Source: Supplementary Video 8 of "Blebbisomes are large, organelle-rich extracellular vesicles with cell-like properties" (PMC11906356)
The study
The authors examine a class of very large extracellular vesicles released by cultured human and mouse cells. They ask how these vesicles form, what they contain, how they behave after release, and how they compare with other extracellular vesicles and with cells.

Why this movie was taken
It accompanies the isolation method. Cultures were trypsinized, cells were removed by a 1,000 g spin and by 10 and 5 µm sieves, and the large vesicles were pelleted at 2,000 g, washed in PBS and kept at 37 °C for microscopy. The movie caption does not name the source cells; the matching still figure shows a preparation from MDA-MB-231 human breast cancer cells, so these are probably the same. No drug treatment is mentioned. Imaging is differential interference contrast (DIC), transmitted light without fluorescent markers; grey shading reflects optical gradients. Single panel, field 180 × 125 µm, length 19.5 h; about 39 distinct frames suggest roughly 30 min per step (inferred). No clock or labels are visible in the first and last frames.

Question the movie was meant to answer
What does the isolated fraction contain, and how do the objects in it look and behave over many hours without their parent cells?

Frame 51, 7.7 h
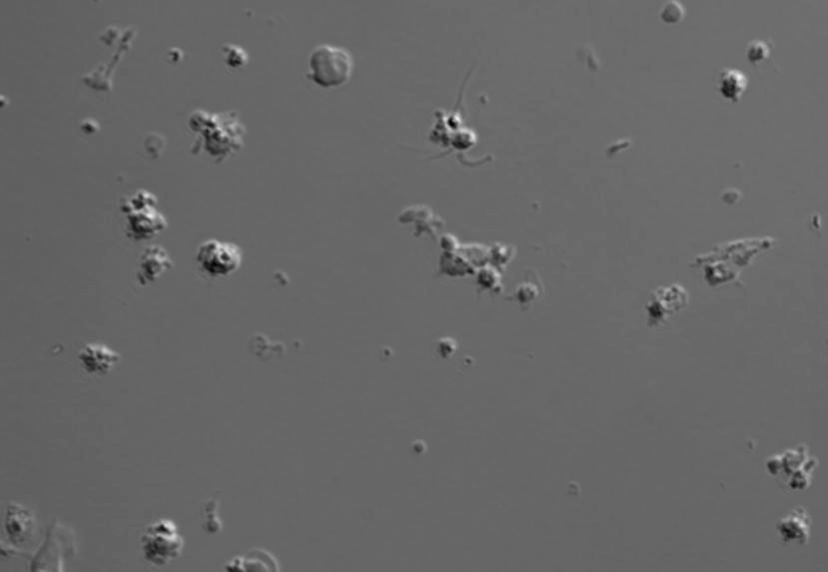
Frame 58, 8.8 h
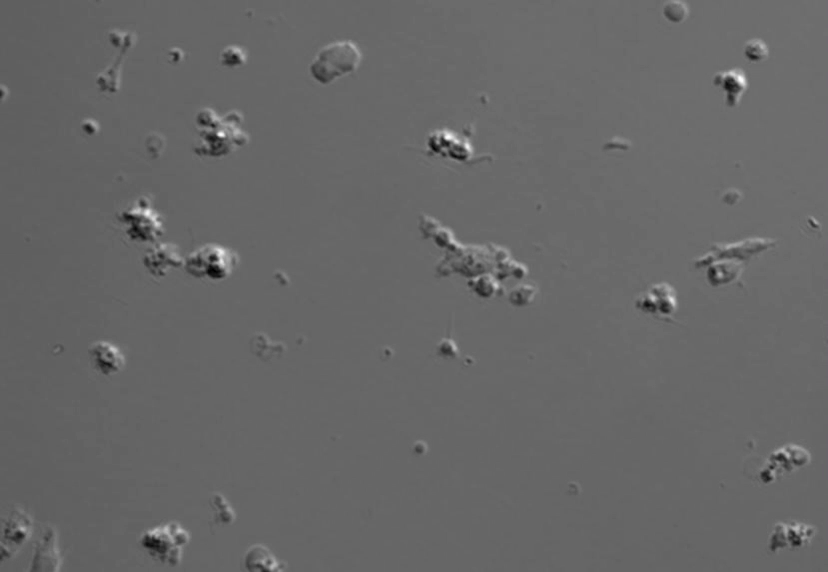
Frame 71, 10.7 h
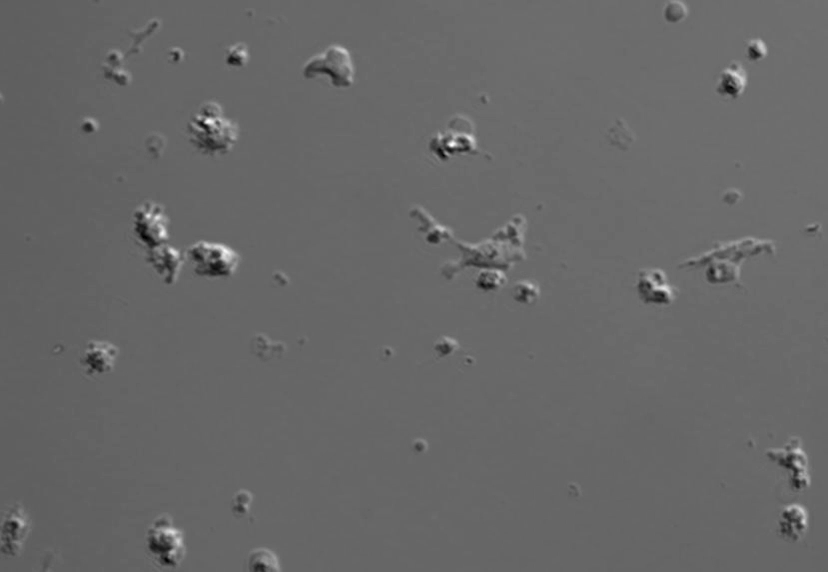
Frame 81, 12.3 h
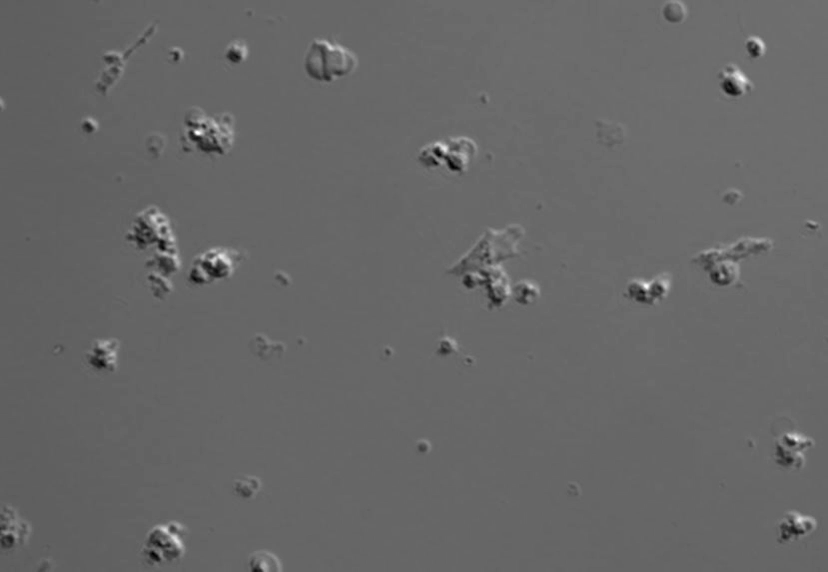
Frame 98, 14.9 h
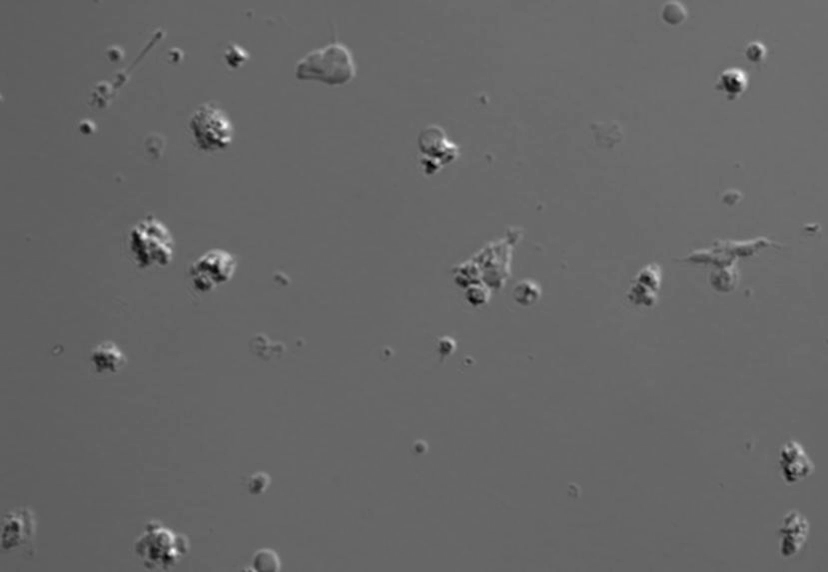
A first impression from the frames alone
One vesicle switches from long filopodium-like processes to a recurrent clear bleb. Seen: fine processes radiate 12-15 µm around 6.6-7.2 h. They are lost apart from one straight process held until about 10.7 h. From about 10 h a clear dome appears on the body away from that process, shrinks, and is large again at several later times until 18.0 h, then the body is compact and knobbly. Established: cells switch between actin-driven and pressure-driven protrusion when cortex attachment and contractility change. Inference: an isolated vesicle may run the same switch, perhaps as its actin supply or membrane-cortex linkers decline. A bleb returning to one place suggests a persistent local cortical defect; half-hour sampling could instead be catching one fluctuating dome.

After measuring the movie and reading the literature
A cell fragment grows threads, then a dome
One isolated giant vesicle put out long thin threads for about two to three hours and later showed a clear dome on one side in all 17 half-hour images over eight hours, but two of four inspected neighbours show threads and clear blebs in the same image, so a switch between the two is not shown.

The sequence is real in one vesicle; a switch is not established. Two needed tests cannot be run: half-hour images cannot separate one standing dome from repeated blebs, and no actin or linker marker was imaged. My automatic dome searches also failed, so the dome count below is visual.

Giant vesicles released by cancer cells are known to bleb, and the source paper also pictures actin spikes on them. This movie contains 39 distinct images about half an hour apart. The vesicle was knobbly for nearly five hours. Threads appeared at 5.1-5.6 h, and several radiated from 6.2 to 7.7 h. Five of five measured tips lay 5-13 µm beyond any ground the body covered in the earlier images, so they look newly extended rather than left by a shrinking body. A ridge detector agrees on the main burst, but misses some visible threads and fires occasionally on neighbours. The thread that lasted until about 10.8 h ended on a particle that stays in place all movie, so it is better called a tether.

A clear cap was visible in 17 of 17 images from 9.8 to 18.0 h, small in three, and then weak or lost. Thread and cap overlapped in three images.

Neighbours argue against an ordered programme. Two of four inspected show threads and clear blebs together: one vesicle in one image, another in four. A third had lone threads without a lasting cap, and the fourth had no threads. Coexistence was the first reader's own refuting condition.

The cap's persistence on one side is the more interesting part. In Video 1, one vesicle, blebs at a given angle last a median of 15 s and at most 60 s; an average 60-degree sector is extended by over 1.5 µm in 10% of frames. With a looser 1 µm threshold this rises to 30%, and 61% in the busiest sector. Random blebbing would still rarely fill one side 17 times running, but the vesicles and measures differ, DIC shading favours up-right edges, and a neighbour's cap also sits at a similar place in four images. A dying vesicle in Video 7 gains a smooth halo, but its body collapses, unlike here.

The paper's figures show blebs and thin protrusions on single fixed vesicles, without order. Whole cells alternate blebs and actin-rich protrusions, weaker membrane-cortex attachment favours blebs, and nucleus-free fragments bleb repeatedly. What remains new is one vesicle's time course. I read it as two ordinary activities overlapping; cause is untested.

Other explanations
1. A true switch from actin-driven to pressure-driven protrusion as linkers or actin decline (about 0.15). For: order in 1 vesicle. Against: coexistence in 2 of 4 neighbours and in 3 images of the target; compact knobbly form returns at 18.5-19.5 h. Not testable without markers. 
2. Sublethal or osmotic blister (about 0.15). For: 1 raptinal vesicle in Video 7 acquires a smooth halo round a granular body from f75. Against: there the halo stays round a collapsed body with little reshaping; here the dome changes size, the body keeps reshaping, and the dome goes. 
3. Separate vesicle adhering to the body (about 0.07). For: smooth round rim, about 5 µm. Against: starts small at f65, grows, shrinks at f85, moves with the body; no arrival seen, though half-hour steps could miss one. 
4. Threads are retraction fibres (under 0.05). Against: 5 of 5 tips outside earlier sampled footprints, and no fibres visible earlier. Spreading between images or before the movie was not sampled. 
5. Compression, focus or drift artefact (under 0.02). Against: sharp threads move and change between images; drift is small.

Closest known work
Nearest for the object: PMC11906356 (opened): blebs and actin protrusions on the same vesicle type, no time order. 
Nearest for the behaviour: PMC5010735 (opened, passages): zebrafish cells alternate actin-rich protrusions and blebs during runs and tumbles; nucleated cells. 
PMC2994655 (opened, passages): lowering membrane-cortex attachment raises blebs at the expense of filopodia and lamellipodia; whole cells, a perturbation. 
PMC4552846 (opened, passages): anucleate Dictyostelium fragments repeatedly bleb, leukocyte fragments too (abstract); no thread phase in the passages read. 
PMC3782453 (opened, passages): infected macrophages extend filopodia-like protrusions followed by blebs. 
PMC12540046 and PMC12905855 (opened, passages): comment and review on blebbisomes; no such sequence found. 
PMC4522647 and PMC13364714 (abstract only): confined cancer cells hold a large stable leader bleb. 
Left as new: the time course in 1 nucleus-free vesicle (threads beyond the former footprint, one tied to a particle, later a cap at one side in 17 of 17 images).

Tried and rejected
Low-texture area and circle fit and a blind arc search did not discriminate dome images; fits hit the smallest allowed radius. They failed and do not support the dome count. A first ridge fraction in an annulus rose at f41-f51 but also at f125-f128, when a neighbour drew near, and was replaced by linked ridges, which themselves miss f55, f68 and f71 and fire on neighbours. Retraction fibres rejected by the footprint test. The straight process as a cell axis rejected because its end sits on a fixed particle. Three lower-left and left neighbours were run through the detector but not inspected for domes. The needed test, imaging every few seconds with actin and membrane markers, cannot be run on these files.

